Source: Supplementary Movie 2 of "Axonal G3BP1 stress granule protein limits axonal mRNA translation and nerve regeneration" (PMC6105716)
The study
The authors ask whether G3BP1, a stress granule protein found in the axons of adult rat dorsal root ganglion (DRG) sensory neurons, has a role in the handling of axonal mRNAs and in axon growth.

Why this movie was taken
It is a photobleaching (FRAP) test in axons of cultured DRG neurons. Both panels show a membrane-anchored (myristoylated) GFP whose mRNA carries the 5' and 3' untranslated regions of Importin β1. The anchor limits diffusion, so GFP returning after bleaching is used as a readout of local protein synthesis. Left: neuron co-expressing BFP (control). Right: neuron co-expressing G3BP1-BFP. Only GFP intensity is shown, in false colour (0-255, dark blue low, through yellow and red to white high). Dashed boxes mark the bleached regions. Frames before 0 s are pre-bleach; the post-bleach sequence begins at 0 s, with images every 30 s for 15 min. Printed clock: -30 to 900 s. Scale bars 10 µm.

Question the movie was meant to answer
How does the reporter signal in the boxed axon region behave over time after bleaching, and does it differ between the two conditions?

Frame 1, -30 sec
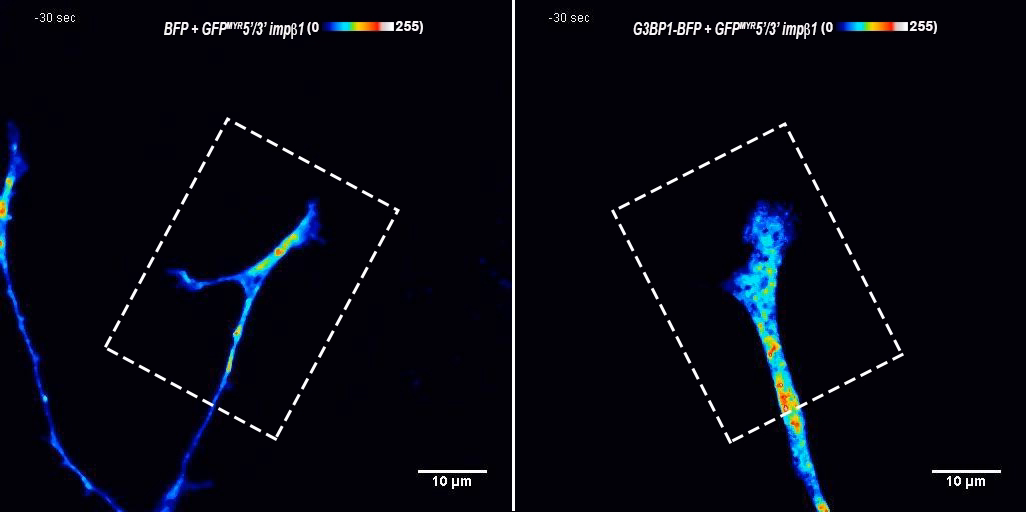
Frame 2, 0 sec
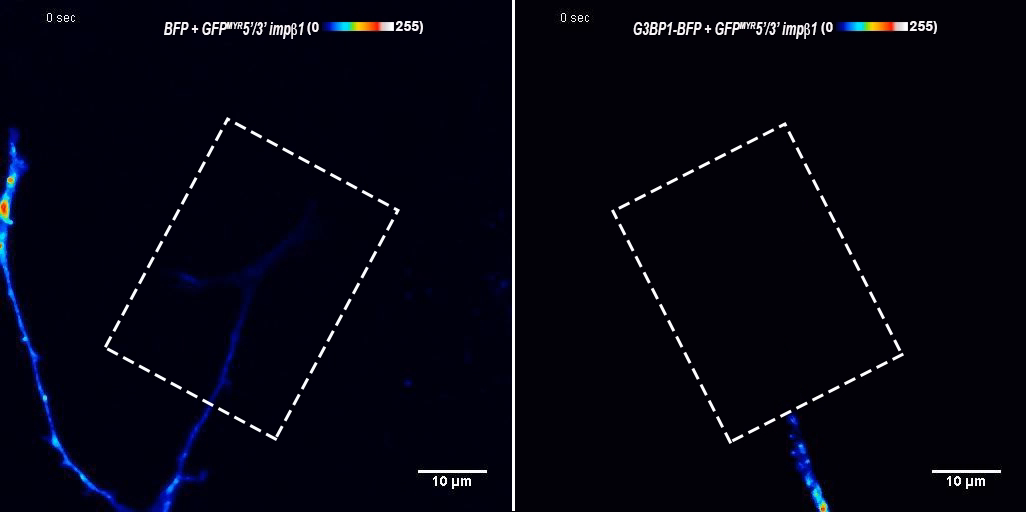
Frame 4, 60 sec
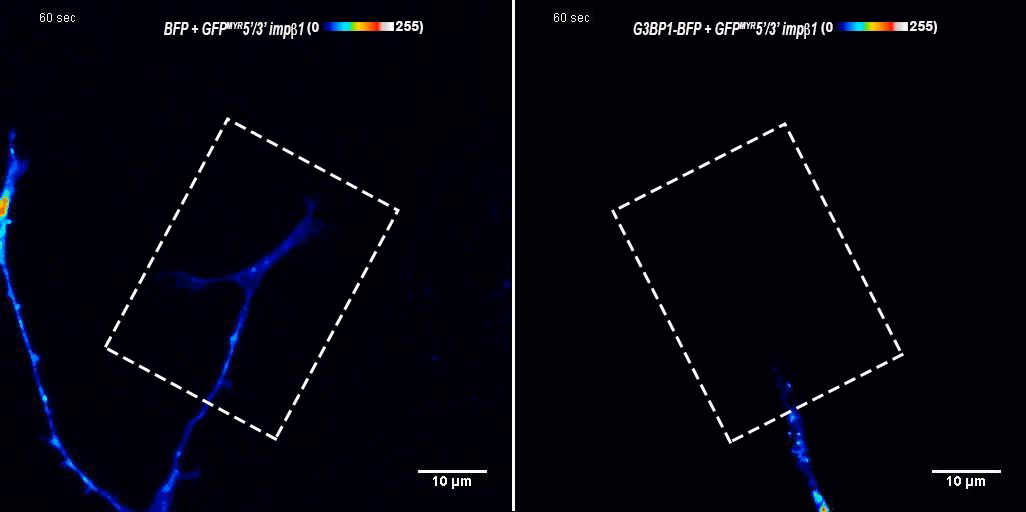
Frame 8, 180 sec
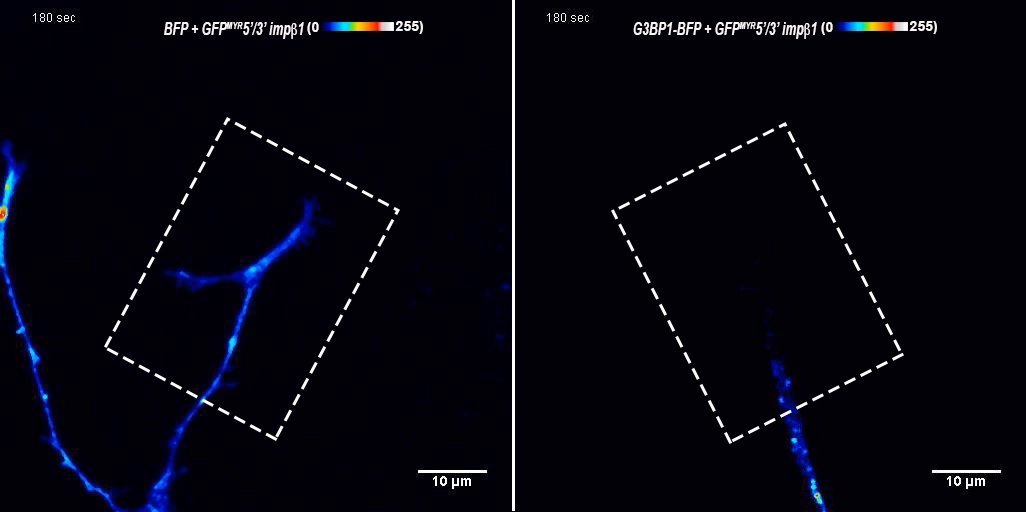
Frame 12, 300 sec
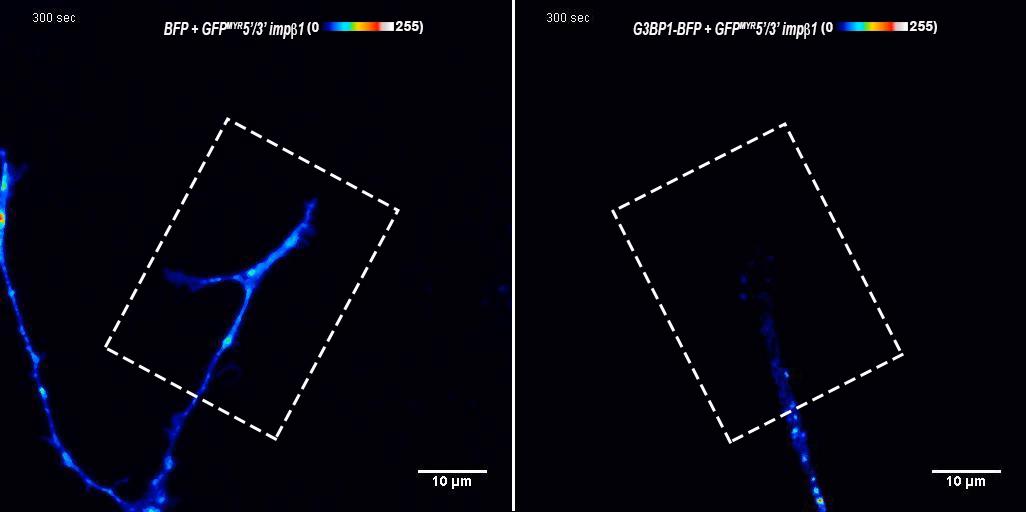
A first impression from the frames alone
Reporter returns everywhere at once, too early for maturation and too far out for the spread seen in the other axon. Seen: by 30-60 s the control shaft, fork and thicker branch brighten together, with no front moving in from the border. In the G3BP1 axon the same anchored reporter needs about 300 s to form a continuous signal to roughly 17 µm, which implies spread of order 0.1-0.5 µm²/s (a rough length²/time estimate). If the control membrane behaves alike, diffusion should take minutes to reach its tip. Established: newly made GFP usually needs minutes to become fluorescent. Inference: much of the first minute is neither lateral diffusion nor new synthesis. Reversibly dark GFP, already translated GFP finishing maturation, or fast vesicle delivery could supply it. The control also kept a faint residue at 0 s, so its milder bleach may favour dark-state return.

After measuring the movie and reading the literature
One axon ending regains some light unusually fast
In one of six filmed axon endings, about a sixth of the erased membrane-GFP light came back along the whole 35 µm within 30 seconds without a visible moving front and then slowed sharply; the cause was not tested, and new protein is only one of several possible sources.

The first reader saw the control terminal brighten everywhere within 30-60 s, without a front. The pixels agree for this axon, but it is 1 of 6. The box rises from 8.6 to 25.6% of pre-bleach in 30 s, with 12-20 points gained at nearly every distance out to the tips. Gain then falls to about 6 and 4% per 30 s. In the distal half the first gain is 2.8 times the following ones, and 9.7 ± 1.9 points remain after a smooth exponential is allowed. One correction: the 0 s frame is already graded, from about 41% near the border to 4-6% at the tips. An unbleached neurite in the same panel stays steady.

None of the other five panels has such a step (ratios 0 to 1.4). Two show a lag instead, as expected for a front, so the method can tell the cases apart. The G3BP1 panel beside this axon is clipped at black until 60 s, so it cannot rule out a weak return. Its measurable spread, about 0.35-0.37 µm²/s, supports the reader's estimate, and at that rate diffusion could not fill the control tips.

The cause is untested. Fixed axons, an inhibitor on this axon, or faster frames are needed and not available. The paper's averages speak against a general effect: for this reporter the anisomycin mean is about -6% at 30 s, and in a second data set the control mean is about 0% while the G3BP1 group gains about 7% (Fig. 6c). On the other side, inhibitor-treated axons gain about 4-5% at 30 s with the nrn1 and gap43 reporters, so some early return that does not need synthesis is already plotted.

I favour return of GFP that existed before the bleach, at about 60%. Reversible dark-state GFP is a documented FRAP artefact and the bleach here lasted about 66 s. A fast unanchored pool has the right speed (soluble GFP, Fig. 2c), but should drain the shaft outside the box, as it does in Supp. Fig. 2a and in simulation; here that shaft keeps about 90% at 10 µm. Maturation of GFP translated before the bleach is not excluded, because a standing immature pool causes no lag.

A referee raised diffusion and transport; the authors replied with shaft averages. The spatial profile was not found in print. This is a single-cell caution about early time points, resembling a known artefact, and it does not overturn the paper's average difference.

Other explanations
1. Dark-state GFP, about 35%. For: uniform, brief, known artefact. Against: absent from the anisomycin mean for this reporter, from the control mean of the second data set (Fig. 6c, about 0% at 30 s), and from 5 of 6 panels.

2. Fast or poorly anchored GFP, about 20%. For: speed (Fig. 2c soluble GFP). Against: a uniform-tube simulation with a 66 s bleach gives, at D 8-30, only 28-56% left at 10 µm outside the box; the axon keeps about 89-93% there. In Supp. Fig. 2a soluble GFP visibly drains that shaft. The real shaft widens and branches, so the test is not final, and a small mixed pool was not simulated.

3. Diffusion at the rate of the G3BP1 axon, about 5%. For: the reporter does move; the shaft outside the G3BP1 box is at 8-36% at 0 s. Against: at D 0.4 the simulated tips stay at their 0 s value for 120 s.

4. Synthesis, or earlier-made GFP finishing maturation, about 25%. For: on average the impβ1 early rise is absent with anisomycin; a standing immature pool removes any lag, so 'too early for maturation' fails as an argument. Finishing maturation is itself pre-existing protein and would count partly with the best reading. Against: sharp drop after 30 s.

5. Vesicle delivery, about 5%. Against: smooth gain; 30 s frames cannot follow it.

6. Display, compression or shape change of the terminal, about 10%. For: low 8-bit false-colour values, raised 0 s background. Against: stable unbleached neurite.

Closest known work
Nearest: PMC4169462 (opened). GFP photoswitching gives an artificial fast component in FRAP, largest for slow proteins. Same: slow reporter, strong bleach, brief early gain. Differs: nuclear H2B, fast imaging. Left as new: only the spatial and temporal profile of such a gain in one axonal translation-reporter terminal, with its cause unproven.

PMC3404055 (opened): same group's anchored reporters in DRG axons with inhibitors; no first-minute spatial profile in the passages read.

PMC13440112 (opened): myr-Dendra growth cone FRAP at 0, 20, 40 min only; anisomycin blocks it.

PMC5428787 (opened): single-molecule Venus translation imaging in growth cones, with maturation half-time under 2 min in vitro.

PMC6497228 (not opened; abstract): model of axonal membrane diffusion.

Yudin et al. 2008: not found in the open set; known only from the authors' reply.

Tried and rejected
- Dim or defocused 0 s frame: rejected.
- Narrow-mask kymograph: unreliable near the border once the shaft shifts; redone.
- Diffusion plus uniform gain on 2 µm bins over 0-120 s: unconstrained in the control (D = 7 ± 13).
- Step as a general feature: rejected, 1 of 6 panels; Movie 2 G3BP1 and Movie 3 G3BP1 give a negative step, that is a lag (-1.2 ± 0.4, -11.6 ± 2.5), and Movie 1 and Movie 3 controls give -4.7 ± 3.1 and -2.5 ± 1.9.
- My first estimate of a 12-point step: reduced to about 10 once a smooth exponential was allowed.
- Single fast-diffusing pool: disfavoured, since it drains the outside shaft in simulation.
- G3BP1 terminal as proof against photophysics: not used, panel clipped.
- Late onset of GFP fluorescence as proof against synthesis: rejected, an immature pool removes the lag.

